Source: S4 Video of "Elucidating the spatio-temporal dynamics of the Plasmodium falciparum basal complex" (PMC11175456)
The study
The authors examine the basal complex, a ring structure used in cell division by the malaria parasite Plasmodium falciparum. In human red blood cells, one mother parasite (a schizont) divides into 16-36 daughter cells (merozoites), each with its own basal complex ring. The authors use expansion microscopy and live imaging to map where and when ring proteins are present.

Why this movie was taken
It is a live recording of two ring proteins in the same parasites, with no drug treatment. Purified live schizonts carry PfCINCH-mScarlet (magenta), a basal complex protein used to mark the rings, and PfSLACR-mNeonGreen (green), another basal complex protein. The three panels show the same view: left, merge; middle, PfCINCH only; right, PfSLACR only. Each frame is a 3D rendering of a confocal (Airyscan) z-stack. Stacks were taken every 15 min for 11 h according to the caption (the methods say 12 h). The movie plays at 0.5 s per time point. Scale bar 1 µm. The file matches Fig 5B.

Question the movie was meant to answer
Where and when is each protein seen during the recording, and how do their patterns compare over time?

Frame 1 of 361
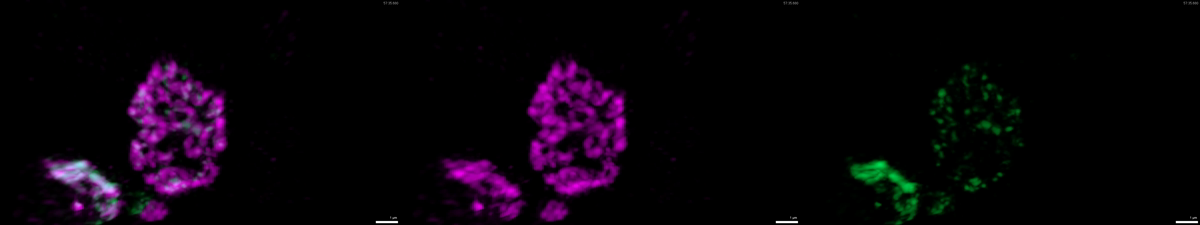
Each *Plasmodium falciparum* schizont divides inside its red blood cell by enclosing nuclei and organelles into many merozoites at once. In work on this parasite, a basal complex ring sits at the leading edge of each daughter's inner membrane complex. It starts near the apical end, widens as it travels basally around the growing daughter, then narrows to help separate it from its siblings and the residual body. PfCINCH marks these rings, and PfSLACR is the component whose timing is being compared with it.

The central schizont has already built basal complexes for many daughters: PfCINCH forms a dense array of loops around dark lumens. Overlap in the 3D rendering prevents a reliable ring count, but this packing suggests segmentation is under way, with rings probably still open. PfSLACR is present but sparser, mostly as separate puncta, some on PfCINCH structures and others apparently beside them. It has therefore not formed an equivalent set of complete rings here.

The parasite next to it, cut off by the field edge, carries much stronger PfSLACR in elongated bands that largely coincide with PfCINCH. It may be at a different stage of segmentation; differences in orientation, health or depth could contribute. Following the central schizont will test whether PfSLACR later fills in its rings.

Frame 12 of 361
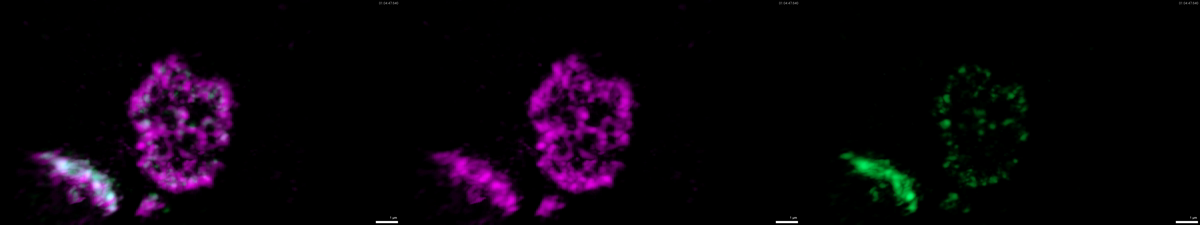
The central schizont still holds its daughters in segmentation with PfCINCH rings open, but the array has been rearranged in a single time step, about 7 min on the frame clock (the caption gives 15 min). PfCINCH loops around dark lumens persist in new positions, and the schizont's outline is broader and more rounded. Because individual rings cannot be matched across the step, I can't say whether any widened or narrowed. Whole-cell rotation or jostling of the growing daughters could explain the rearrangement, with real ring movement possibly contributing.

PfSLACR has not filled in these rings. It remains as scattered puncta, many of them on PfCINCH structures near the schizont's periphery, with no clear gain in signal. Recruitment at this stage is therefore either partial or slow relative to one time step.

The neighbouring parasite keeps its strong PfSLACR in a band that largely coincides with PfCINCH, now drawn into a more continuous arc. The difference between the two parasites thus outlasts one time point, consistent with different stages but not proof of it.

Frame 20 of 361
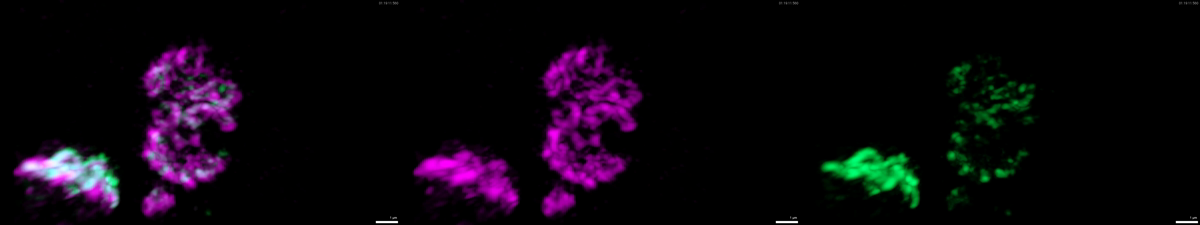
Over two time steps (about 14 min on the frame clock), the central schizont loads more PfSLACR onto its basal complexes. Its PfSLACR signal rises by roughly 80%, and separate puncta give way to brighter, short curved streaks that follow PfCINCH, most clearly across the schizont's middle. PfCINCH in the same parasite stays level, which favours real PfSLACR recruitment over a change in depth or orientation. Most PfCINCH structure still lacks strong PfSLACR, so the two proteins are not yet matched.

The PfCINCH array passed from clear open loops to more crowded, elongated profiles with a deep gap on one side. The daughters and their rings have probably shifted or turned toward edge-on views, perhaps around a ring-free region such as the food vacuole. The images do not show whether the rings widened or closed.

The neighbouring parasite's PfSLACR also strengthened and now extends slightly beyond PfCINCH along its outer edge. This suggests the proteins do not overlap completely there, though movement between channel exposures or a small channel offset could mimic that.

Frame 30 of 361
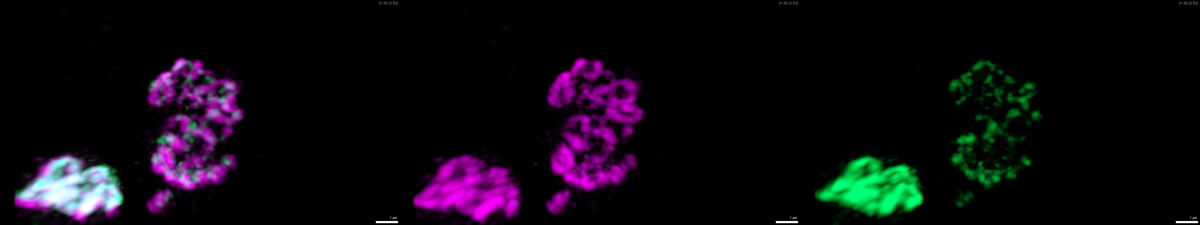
The central schizont keeps loading PfSLACR onto open rings. After one time step (about 7 min), its PfSLACR is about a quarter stronger while PfCINCH does not rise. The streaks across its middle have given way to small puncta and short arcs spread more evenly over the PfCINCH loops, so the protein is reaching more rings as the view changes. Several PfCINCH loops still surround dark lumens, and the deep gap is largely gone, probably because the daughters shifted or the cell turned. Loading remains partial, and the two parasites still differ.

The neighbouring parasite now has PfSLACR on nearly all of its PfCINCH-marked structures. Its previously dim lower part fills in for both proteins, with bands and a few loops overlapping almost completely. Because PfCINCH rises there too, some of the gain probably comes from the parasite turning or settling into better view. Still, the closer match supports PfSLACR being a widespread part of its basal complexes. PfSLACR extends beyond PfCINCH only along a thin outer edge, so the earlier offset probably owed much to orientation, movement or channel offset.

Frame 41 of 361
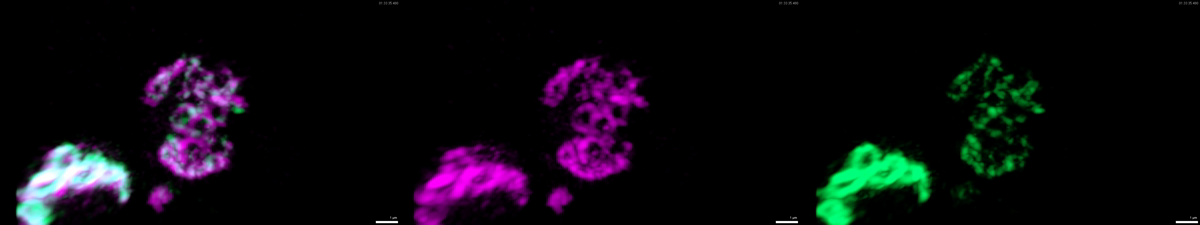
The neighbouring parasite has turned or shifted its daughters within one time step (about 7 min), so several basal complexes now show as loops and curved bands that carry both PfCINCH and PfSLACR. Its interior below the arch has emptied in both channels, which supports last interval's fill-in being mostly orientation rather than new assembly. PfSLACR outlines lumens here, so in this parasite it forms ring-like structures. It also outshines PfCINCH in the lowest part and along one flank, so the match is less complete than I described. Movement between exposures, channel offset or different display thresholds could account for that.

The central schizont remains in segmentation, with PfCINCH rings reoriented but still open, clearest around lumens near its middle. Its PfSLACR gains about another 15% and more often forms short arcs on these rings, while PfCINCH falls slightly, so the relative gain is larger still. A rise that continues through several changes of view fits gradual loading rather than a favourable angle. PfSLACR is still patchy.

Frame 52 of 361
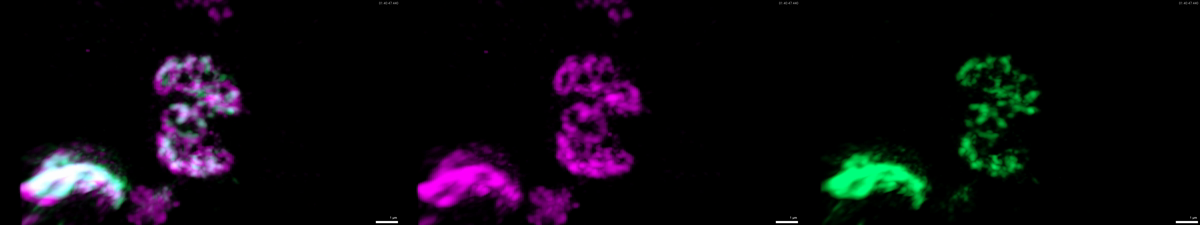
The central schizont now carries PfSLACR on more of its basal complexes, after a single time step (about 7 min). PfSLACR is about a quarter stronger and forms thicker patches and short arcs that follow the PfCINCH loops more closely, while PfCINCH stays nearly level. The steady rise favours gradual loading onto existing rings, although coverage is still patchy. The rings remain open, and the deep gap on one side has returned, so it probably reflects how the daughters are arranged or viewed around a ring-free region.

Two other parasites widen the comparison. One beside the bright neighbour now shows a larger, lobed PfCINCH cluster with only faint PfSLACR, and another at the field edge shows PfCINCH loops with almost none. They probably moved or turned into view. PfCINCH without matching PfSLACR would fit PfSLACR joining later, but depth and detection limits could also explain it.

The bright neighbour's loops have merged into a compact arc in both channels, most likely through reorientation, since ring closure cannot be followed here.

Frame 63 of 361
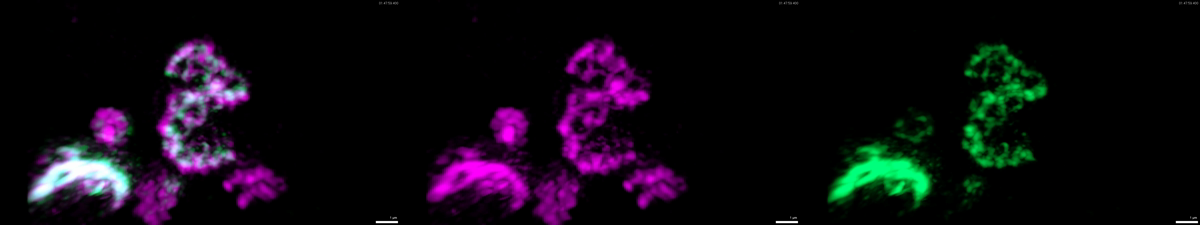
The central schizont's PfSLACR now follows its basal complexes more continuously after one time step (about 7 min). Puncta and arcs join into chains around several PfCINCH loops, especially in the middle and lower lobe, and the PfSLACR signal gains about another 15%. PfCINCH brightens locally, including a dense patch where the lobes meet, but its overall signal stays level, so a turn that brings rings into view does not explain the PfSLACR gain. This strengthens the case for gradual loading onto existing rings. Lumens persist and there is no clear sign of collective ring closure.

Two more PfCINCH-bearing parasites have appeared, most likely by drifting or settling into the imaged volume, since whole arrays would hardly assemble this fast. The compact round one carries faint PfSLACR mainly around its edge, while the lobed one has almost none. PfCINCH without matching PfSLACR is therefore recurrent here, consistent with later PfSLACR recruitment, though unknown stage and health limit that inference.

The bright neighbour has turned again, into a thinner arc still strongly marked by both proteins.

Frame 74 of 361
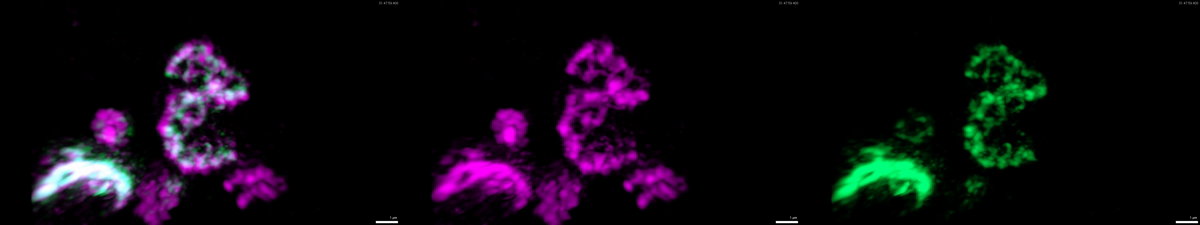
The parasites show no resolved biological change here. The same PfCINCH loops, PfSLACR chains and lumens persist in the central schizont, and the on-frame clock does not advance, so this is one time point held on screen. It neither confirms nor weakens gradual PfSLACR loading, and it says nothing about ring stability from one time point to the next.

The held view does clarify one point. PfSLACR extends past PfCINCH on the same side of both the bright neighbour and the compact round parasite, while PfCINCH tends to show alone on the central schizont's opposite flank. An offset shared between separate parasites is more likely to come from channel registration than from PfSLACR occupying a distinct outer zone, so the edge-only PfSLACR I described in the round parasite should be read cautiously. The large difference in PfSLACR strength between parasites is not explained by such an offset, and could still reflect stage.

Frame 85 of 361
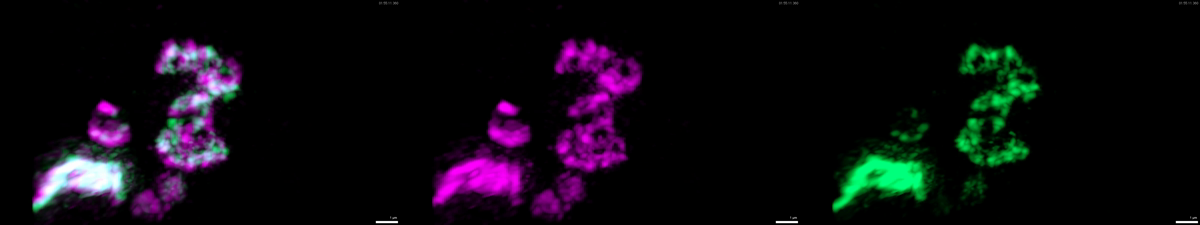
The central schizont remains in segmentation, with its basal complexes rearranged again in one time step (about 7 min). A row of PfCINCH loops at the top, a narrow waist and a rounded lower cluster replace the C-shaped array. The daughters have probably shifted or the cell has turned, and lumens persist without clear collective closure.

PfSLACR on these rings keeps rising, by almost a fifth, while PfCINCH is unchanged, so the gain of earlier steps has continued through a reorientation. That supports real loading more than a favourable view. Coverage remains uneven: the lower cluster's interior has PfCINCH patches with little PfSLACR, while PfSLACR-only patches lie on both of the schizont's flanks. A single fixed channel offset does not easily explain this; movement between exposures or uneven loading might.

The round parasite's PfCINCH now forms a cup and separate cap, with PfSLACR still faint. The lobed PfCINCH-only parasite is gone, probably having drifted out of the imaged volume.

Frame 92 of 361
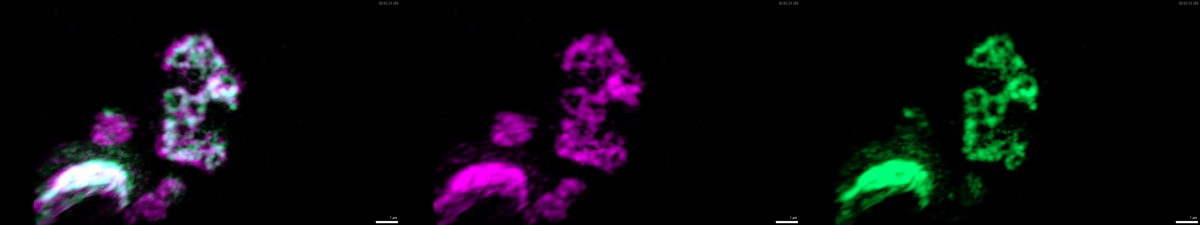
The central schizont now has PfSLACR outlining many of its basal complexes as near-complete loops, after one time step (about 7 min) that adds about 15–20% more PfSLACR and no PfCINCH. Through its middle and lower half, PfSLACR encloses the same dark lumens as PfCINCH, and the two overlap almost throughout. This is the filling-in I set out to test, and it fits gradual PfSLACR loading onto rings that PfCINCH already marked. A more face-on view of the rearranged daughters probably helps reveal the loops. The persistent lumens give no sign of collective closure.

In earlier work, two other late components, PfMyoJ and PF3D7_0214700, join the ring when it is widest, about 0.9 µm across [PMC10317984]. The lumens here, roughly 0.7–0.9 µm between the brightest parts of their rims, suggest that PfSLACR also loads near full expansion.

Most PfSLACR-only flank patches have gone, so they were more likely movement between exposures than uneven loading.

The round parasite's PfCINCH cup and cap have become a dimmer, mottled ball, through turning or internal rearrangement, with PfSLACR confined largely to a small spot at one edge. The low PfSLACR in this parasite thus survives a change of view, though its stage and health remain unknown. The bright neighbour has drawn into a smoother arc, still strongly double-marked.

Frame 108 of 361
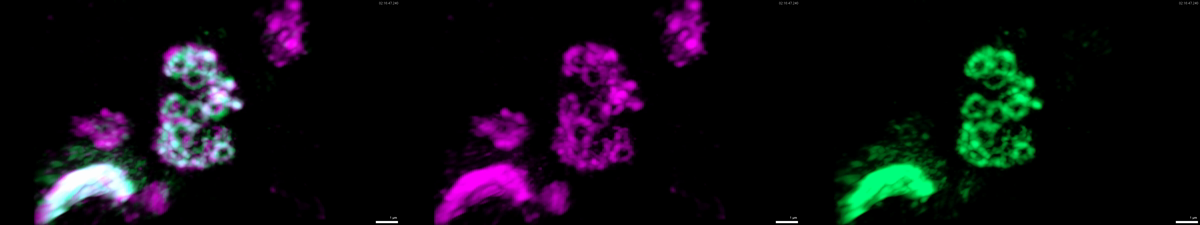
The central schizont goes on loading PfSLACR onto its basal complexes through two further rearrangements (about 14 min on the frame clock), and more of it now forms distinct round loops. They enclose lumens in the top, middle and lower clusters, largely tracing PfCINCH. PfSLACR gains more than a quarter over the interval while PfCINCH changes little, so loading continues without a visible plateau. Loops that persist across changing views favour a stable PfSLACR component of these rings over a favourable angle. PfSLACR lies slightly outside PfCINCH on some loops, but mainly on one side, which fits movement between exposures or channel offset better than a concentric outer layer. The open lumens argue against collective closure; the compact double-marked spots on one flank could be edge-on rings or small contracted ones.

A newly arrived parasite, probably drifted into the volume, carries strong PfCINCH with barely detectable PfSLACR. Weak signal from depth is therefore a poor explanation, so an earlier stage remains plausible.

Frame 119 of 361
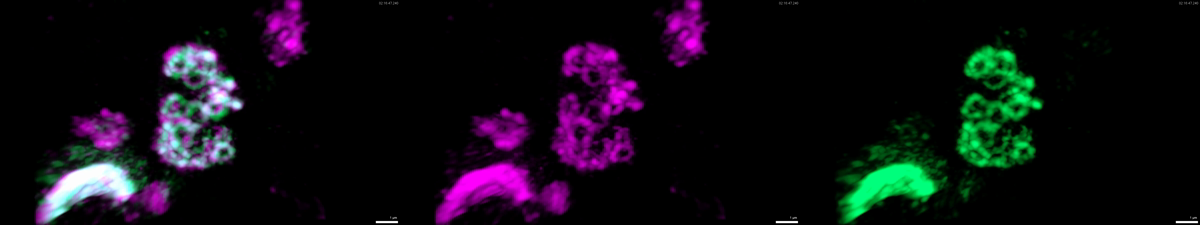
The parasites show no resolved change over this interval. Every PfCINCH loop and PfSLACR ring keeps its place, and the on-frame clock stands still, so this is one time point held on screen. It says nothing about how stable the rings are, or whether loading is complete.

The held view does bear on two readings. The bright neighbour shows PfCINCH alone along one flank and PfSLACR alone along the opposite one, and the central schizont has a similar PfCINCH-only fringe on the matching side. That shared direction again favours channel offset over a PfSLACR layer outside the ring.

Weak, granular PfSLACR also fills the space between the bright neighbour and the PfCINCH-rich parasite beside it, with little PfCINCH there. Channel offset is far too small to explain a band this wide, and out-of-focus light is a weak explanation because the arc is about as bright in PfCINCH, which casts no matching halo. It is more likely a PfSLACR pool outside the rings, perhaps in the bodies of the neighbour's daughters, though neither membranes nor apical structures are labelled. The faint PfSLACR in the adjacent PfCINCH-rich parasite could partly belong to this pool, apart from a few small spots lying on its PfCINCH structures.

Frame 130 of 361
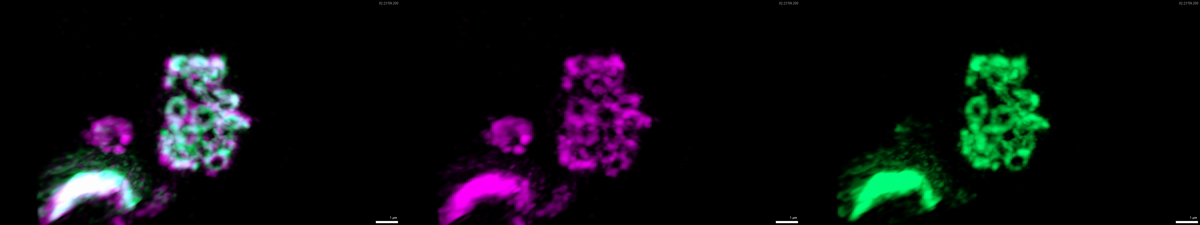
The central schizont keeps its basal complexes open and double-marked through another rearrangement, in a single time step followed by a held image. Its PfSLACR rises again, by about 15%, with PfCINCH level, so loading is still under way. The gaps between its ring clusters have largely filled, so PfCINCH and PfSLACR loops now pack its middle and lower half, several around clear lumens. This probably reflects daughters shifting or the cell turning, since new rings would hardly appear already carrying both proteins. The flank that held compact double-marked spots now shows an open loop and an elongated profile, which favours edge-on rings over contracted ones, although individual rings cannot be matched. Some PfCINCH patches inside PfSLACR loops may be rings overlapping at other depths.

The small parasite above the bright neighbour now forms a PfCINCH-rich, hollow outline with one bright spot and only traces of PfSLACR, so its imbalance survives another change of view. The isolated PfCINCH-rich parasite has gone, most likely out of the imaged volume, because such abrupt loss says little about ring disassembly.

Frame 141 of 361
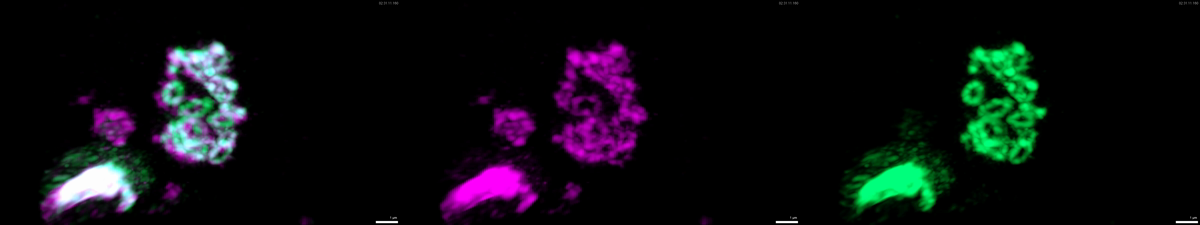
The central schizont still holds many open, double-marked basal complexes after one further time step, followed by a held image. Its middle has loosened again around a dark gap, leaving one ring nearly isolated on the flank and an elongated, probably tilted one beside it. The isolated ring is roughly 1 µm across, slightly inflated by blur. That is about the width of a merozoite, so it fits a ring near its widest rather than a contracted one, though one ring cannot speak for all.

PfSLACR traces both rings more cleanly than PfCINCH, which is displaced toward one side of each. That shared direction again suggests channel offset or movement between exposures, although PfCINCH also seems relatively weak there. The lower cluster's nested loops are probably rings overlapping in depth.

The small PfCINCH-rich parasite has become a compact, mottled cluster still nearly lacking PfSLACR; its hollow outline and bright spot were therefore probably view-dependent. The bright neighbour's arc has straightened, with a double-marked hook at one end, most likely through turning.

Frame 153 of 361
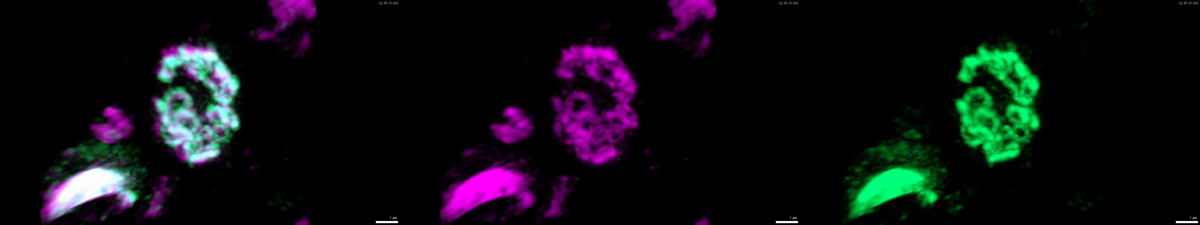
The central schizont keeps its basal complexes open and double-marked through two more rearrangements, separated by a held image. Its rings first surround a large, nearly ring-free centre, then loops on one flank lie across part of it. This layout would fit daughters grouped around a residual body or food vacuole, with the cell turning or daughters shifting, although neither structure is labelled. A clear ring beside the cavity measures roughly 1.2 µm, no smaller than the isolated ring before it, so contraction is still not evident.

PfSLACR follows PfCINCH around most loops, supporting its stable association with these rings. PfCINCH-only fringes now lie mainly along the top rather than the earlier flank, so my fixed channel-offset explanation weakens in favour of movement between exposures.

Another PfCINCH-bright parasite enters at the field edge, probably by drifting, with barely detectable PfSLACR. It repeats the imbalance seen in others and remains compatible with later PfSLACR recruitment, but its stage is unknown.

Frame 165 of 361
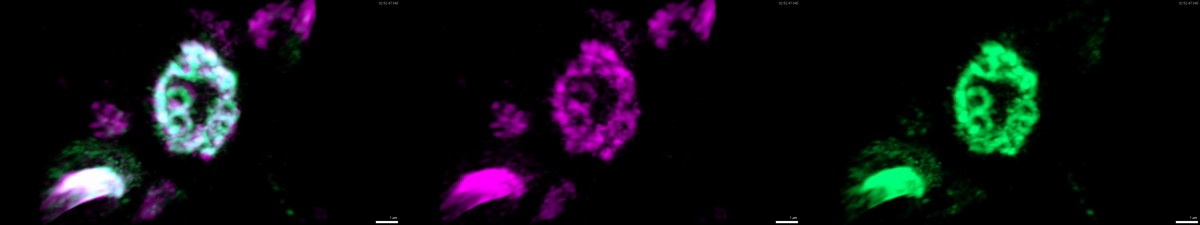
The central schizont now arranges its basal complexes as a nearly closed garland around a dark, ring-free centre, after one time step. The gap in its upper flank has closed, and the rings that lay across part of the cavity have given way to two loops projecting into it from one side. A central cavity seen again after reorientation fits daughters grouped around a residual body or food vacuole, though neither is labelled.

PfSLACR keeps its strength and traces both loops with open lumens. The upper loop looks slightly smaller than the clear ring seen before, but I can't show they are the same ring, and tilt could explain it, so this is not evidence of contraction. PfCINCH there is displaced toward the cavity, while the top fringe has largely gone, which again favours movement between exposures.

The small PfCINCH-rich parasite becomes a dimmer, divided cluster, and the one at the field edge resolves into a lobed arch. Both still have little PfSLACR, so their imbalance survives another change of view.

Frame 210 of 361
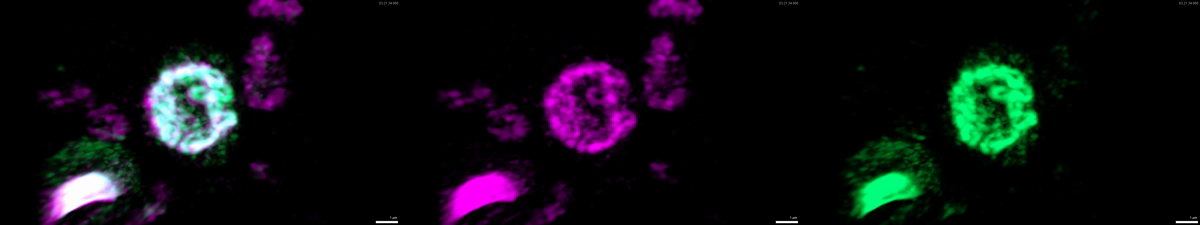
The central schizont's ring array rounds up and starts to draw inward over four time steps (about 29 min on the frame clock), while its basal complexes stay double-marked. Its elongated garland becomes nearly circular, roughly 4–4.5 µm across, and stays so through successive rearrangements, while its footprint falls by about a tenth, so this may be real convergence of the rings as well as turning. The parasite's vacuole is known to round up only minutes before egress [PMC11731718], but its membrane is unlabelled here; what rounds is the array of rings, and nothing shows egress.

PfSLACR has stopped rising on the rings, so loading appears to have levelled off. At the same time a faint, granular PfSLACR halo appears outside the array, with almost no PfCINCH. It resembles the one beside the bright neighbour, which would fit PfSLACR in the daughters' outward-lying bodies once their rings have moved toward the centre, though those bodies are unlabelled.

The two loops inside the cavity disappear from view, then loops reappear along one flank beside a notch. These are close in size to earlier loops, so ring contraction is not shown. A PfSLACR-rich patch on that flank is short-lived, consistent with movement between exposures.

The PfCINCH-rich parasite from the field edge moves alongside, briefly forms a hollow outline, then dims. PfSLACR stays faint throughout, so its imbalance persists.

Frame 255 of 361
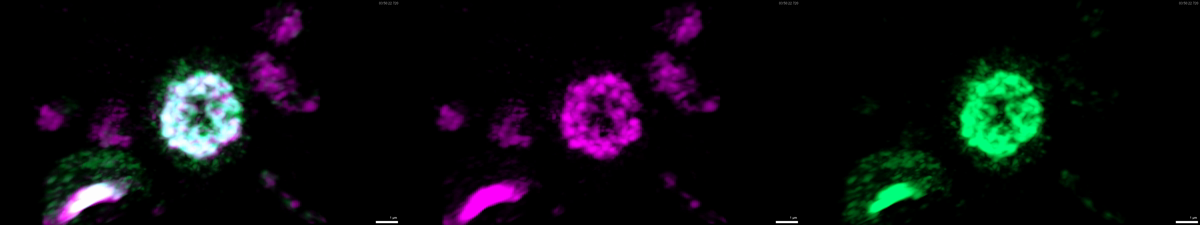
The central schizont's basal complexes stay open where they can be resolved, so contraction is still unproven. Over four time steps (about 29 min on the frame clock), loops of much the same size as before remain on its flank for the first three. In the last step the ring-free centre narrows and PfCINCH looks more bead-like, but several lumens can still be made out, especially in PfSLACR. Real constriction, known late in segmentation, would eventually close those lumens; a turn that stacks rings edge-on explains the abrupt change better, and the flank gap opened and closed meanwhile.

PfSLACR stays with PfCINCH on the rings without clear gain or loss, and the schizont's array remains rounded and compact, about 4 µm across, with no sign of egress. The PfSLACR halo outside the array persists and strengthens slightly while the rings do not brighten, so it is unlikely to be their out-of-focus light.

The PfCINCH-rich parasite alongside persists as shifting clusters with almost no PfSLACR. The bright neighbour's arc thins abruptly in both channels, through turning, drift or further convergence of its rings.

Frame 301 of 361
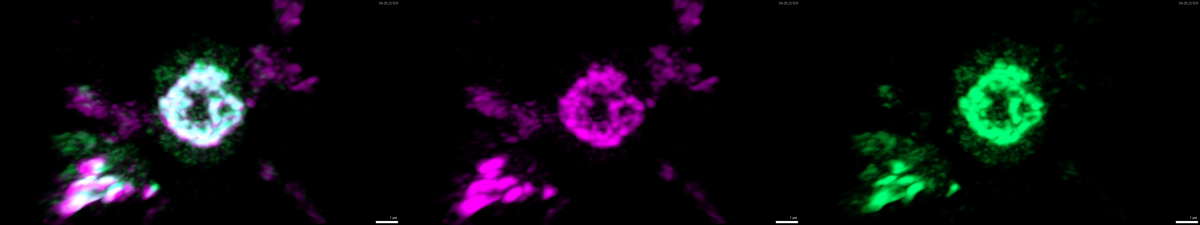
The bright neighbour's basal complexes abruptly separate into distinct bodies. Over about 36 min on the frame clock, its compact arc thickens overall and becomes striated, then in the last 7-min step resolves into several elongated pieces carrying both PfCINCH and PfSLACR, one lying well apart. Its granular PfSLACR halo is still present at that point. Daughters coming apart, or egress, could produce this, but merozoites and host membrane are unlabelled and a turn could also spread the rings; continued dispersal would favour separation. Paired offsets within the pieces suggest movement between exposures.

The central schizont's ring-free centre reopens in the first step, and double-marked loops roughly 0.8–1 µm across return along one flank, so its narrowed centre was mostly a matter of view. Its rings neither gain nor clearly lose PfSLACR, and the array stays compact. The PfSLACR halo outside it becomes easier to see, although PfCINCH, comparably bright on the rings, has no matching halo. That favours a real PfSLACR pool, possibly in the daughters' bodies.

The PfCINCH-rich parasites stay PfSLACR-poor; one shows a small PfSLACR patch that comes and goes, too inconsistent to call recruitment.

